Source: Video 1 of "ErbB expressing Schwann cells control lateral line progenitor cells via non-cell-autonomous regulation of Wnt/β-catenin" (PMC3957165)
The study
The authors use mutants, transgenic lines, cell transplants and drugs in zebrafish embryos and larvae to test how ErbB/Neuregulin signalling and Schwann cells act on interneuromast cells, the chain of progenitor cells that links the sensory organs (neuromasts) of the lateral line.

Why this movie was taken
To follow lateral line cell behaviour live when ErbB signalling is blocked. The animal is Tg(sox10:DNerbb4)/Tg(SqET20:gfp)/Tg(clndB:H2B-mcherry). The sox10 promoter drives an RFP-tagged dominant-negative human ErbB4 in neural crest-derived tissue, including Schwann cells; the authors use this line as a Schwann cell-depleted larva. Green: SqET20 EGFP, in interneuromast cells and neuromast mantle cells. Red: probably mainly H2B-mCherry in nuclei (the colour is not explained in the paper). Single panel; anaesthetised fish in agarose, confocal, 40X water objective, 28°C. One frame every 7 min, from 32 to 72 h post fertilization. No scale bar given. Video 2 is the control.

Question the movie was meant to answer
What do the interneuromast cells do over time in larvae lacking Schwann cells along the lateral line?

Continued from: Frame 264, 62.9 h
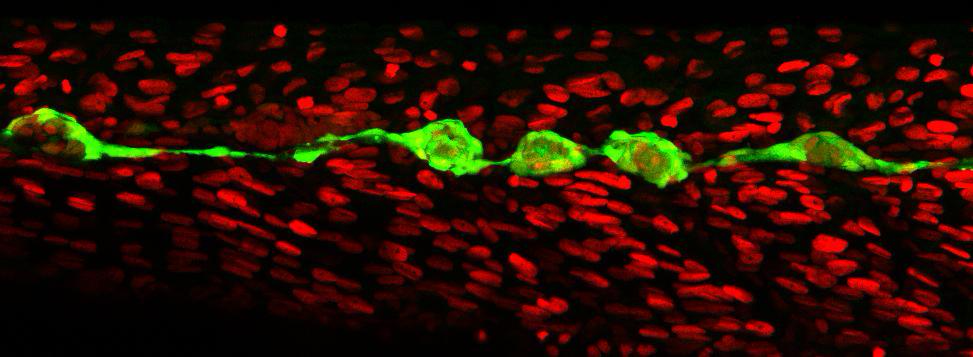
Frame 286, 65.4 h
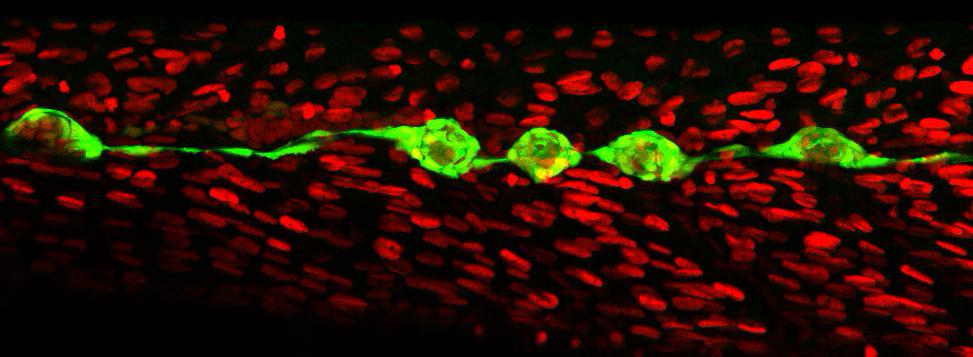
The clusters are settling into neuromast-like architecture, and the fourth is catching up with the others. Its thick headward arm thins as the body becomes more compact. From about 64.1 h, SqET20-positive cell edges appear between and over its rounded central nuclei, which by 65.4 h lie in a domed body with a bright rim. Mantle cells wrapping the interior, or inner cells packing around a shared apical focus, could explain this; a small focus shift could contribute. The first two clusters round up, and the second shows a small dark spot among its nuclei, possibly a forming apical centre. Hair cells remain unidentified, so function cannot be inferred. Thin links persist.

Beside the original neuromast, the broad stalk stretches into a fine thread, so that contact was temporary. The presumed second primordium's elongated patch gives way by 64.6 h to a rounder headward mass that keeps its place, with faint GFP nearby, while its leading part becomes sparse. It is probably leaving an organ behind: in the control larva a patch stopping at a similar place gains a GFP-positive rim. Where its leading cells go cannot be followed here.

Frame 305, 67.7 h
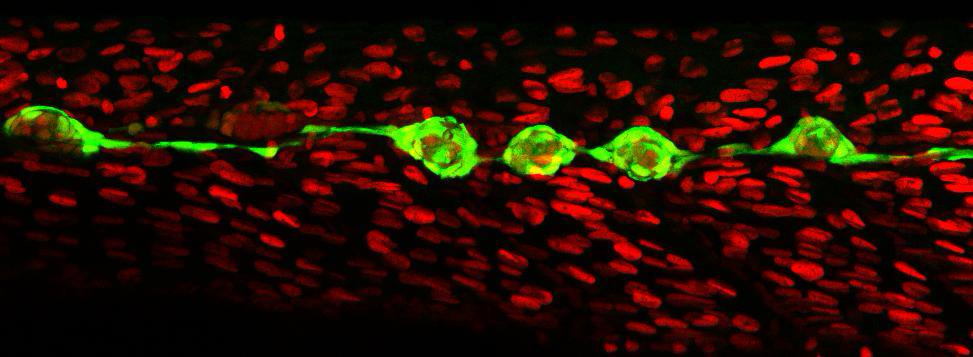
The extra neuromasts are becoming more compact and separate, and the fourth now approaches the organisation of the others. At 65.7–65.9 h a cell rounds up and bulges from its top edge, then merges back by 66.0 h; this is probably a division within the forming organ, though daughters are not cleanly resolved. The body then shortens along the strand and rises into a rounder dome, with rounded nuclei gathered inside a SqET20-bright rim, as expected if inner cells pack together while mantle-like cells enclose them. The link between the first two clusters fades almost completely, though a very thin process could remain. No hair cells can be identified.

Tailward of the fourth cluster, an interneuromast cell rounds up at 65.8–66.1 h and flattens by 66.5 h, then elongated profiles occupy that stretch. Division is plausible, but daughters cannot be traced.

The mass left by the presumed second primordium condenses into an oval body of dim nuclei with faint GFP along its upper edge. This strengthens the case for organ deposition over cells simply leaving focus. The older progenitor strand below it parts by about 66.5 h and stays open, perhaps as its cells retract or are displaced by the new body.

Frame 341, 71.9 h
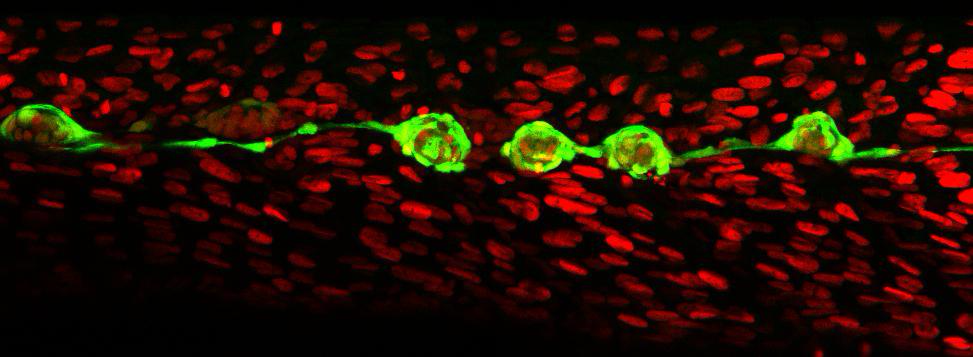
The interneuromast cells end the movie organised as four compact, neuromast-like bodies, so they have kept this architecture rather than falling back into a chain. In the first, the broad headward shoulder draws in, leaving a rounder body on a slim thread, and its faint link to the second is no longer visible. The second and third keep a short bridge. SqET20-bright rims still surround rounded nuclei, but hair cells and function remain unproven.

Progenitors outside the bodies stay mobile. Tailward of the fourth, one contracts into a compact GFP-bright body by 70.5 h, then stretches again without traceable daughters as the strand beyond it thins. Small H2B-mCherry spots appear at the third body's tailward edge from 71.2 h, possibly dying-cell fragments.

The strand beneath the presumed second-primordium organ reconnects by a thin process, while that organ holds its oval shape. Extra organ formation fits loss of a Schwann cell brake: in the control larva, filmed from about 48 h, the interneuromast chain stays thin and forms no such bodies.

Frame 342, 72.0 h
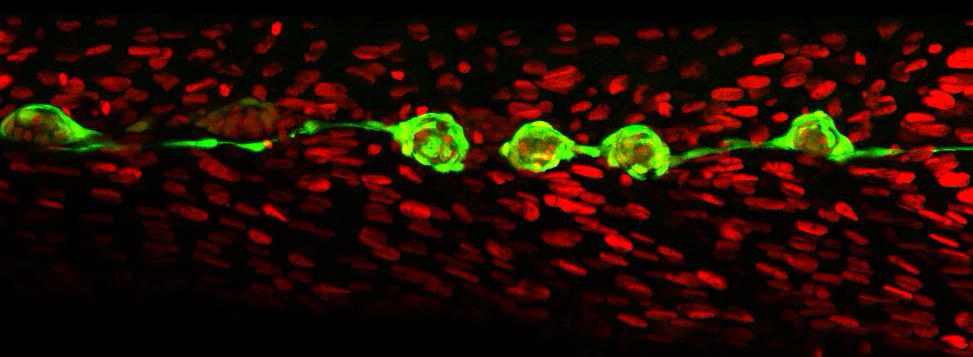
The four extra neuromast-like bodies hold their form over these last seven minutes, with SqET20-positive mantle-like cells still surrounding rounded nuclei, so this organisation is stable on a scale at which the connecting cells still change. In the first body, GFP-positive cell edges now converge on a central point. That could be an apical focus shared by inner cells, but a small focus shift may simply have exposed it.

The small H2B-mCherry spots at the third body's tailward edge are gone, leaving a notch in its rim. Clearance of dying-cell fragments is possible, as is movement out of the plane, so cell death remains unproven. Beneath the presumed second-primordium organ, the thin process bridging the older strand is no longer visible, so that reconnection was brief or the process is now too faint to detect.

Overall, interneuromast cells here clustered, divided and formed organ-like bodies within 40 hours, while the chain in the control larva stayed thin. That contrast is expected if Schwann cells normally restrain them, although the glia themselves are not visible.

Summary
In zebrafish, the lateral line primordium leaves neuromasts linked by interneuromast progenitors, which nerve-associated Schwann cells restrain at short range (PMC4823859). Here dominant-negative ErbB4 should remove those glia. At 32.0 h the progenitors form a strand one or two cells wide beside one neuromast. By 37.2 h they slide together and become plumper, before any division is visible in the chain. From about 39 h they divide again and again: at least ten times by 54.2 h a cell rounds up, splits into two small round cells and flattens back within about 20 minutes, often with H2B-mCherry chromosomes visibly condensed (41.1–41.3, 44.8, 47.4, 53.8 h).

At 44.1 h much of the chain is a thickened cord. It pulls into clusters from about 47 h, yet bridges break and re-form, as at 51.2–53.6 h. Between about 48 and 54 h the largest group's headward end moves tailward by about one neuromast width, and the group splits in two, giving four compact bodies by 60.3 h. By 62.9 h three have SqET20-bright rims around dimmer, nucleus-filled centres, and the fourth follows by about 65–68 h. All four persist to 72.0 h. Meanwhile a probable second primordium enters and leaves its own organ, much as in the control.

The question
In this larva the interneuromast cells do not stay a quiet, thin chain: they gather, proliferate, separate into clusters and organise into four extra neuromast-like bodies between 32 and 72 h. The movie answers what they do clearly: compare 32.0 h (strand), 41.2 h (divisions), 44.1 h (thickened cord), 53.6 h (clusters), 60.3 h (four bodies) and 72.0 h (rimmed bodies). In the control larva, filmed from about 48 h, the chain beside its neuromast stays thin and builds no such bodies. The contrast supports restraint by glia but does not prove it: neither nerve nor Schwann cells are visible, so glial loss rests on genotype, and this is one stretch of one fish per condition. A full proliferation rate, hair cells and function also remain unproven.

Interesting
1. Progenitors next to the original neuromast stay thin and form no SqET20-bright body, while those farther tailward build four. The organ may inhibit its neighbours, or too few cells may lie there; the largest group also moves away tailward. The pattern is clear, the cause a guess. Ablate the neuromast early and count progenitors and organs.

2. One large group shifts tailward and divides into two bodies (about 48–60 h), after bridges repeatedly broke and re-formed, while the next group stays put. Organ number may therefore be set late, by local cohesion or a size limit. I am confident of the shift and split, not of the mechanism. Track nuclei with a membrane marker, and perturb actomyosin or Fgf signalling.

3. Clustering starts hours before the first visible division, and nearly all clear divisions fall between 39 and 54 h, before rims appear. Progenitors may be freed first to move together, then to proliferate, and slow down as they organise. I am confident of the order in this fish, less of the later decline, because packed cells and changed focus hide mitoses. Label S phase at intervals, and block division early to see whether clusters still form.

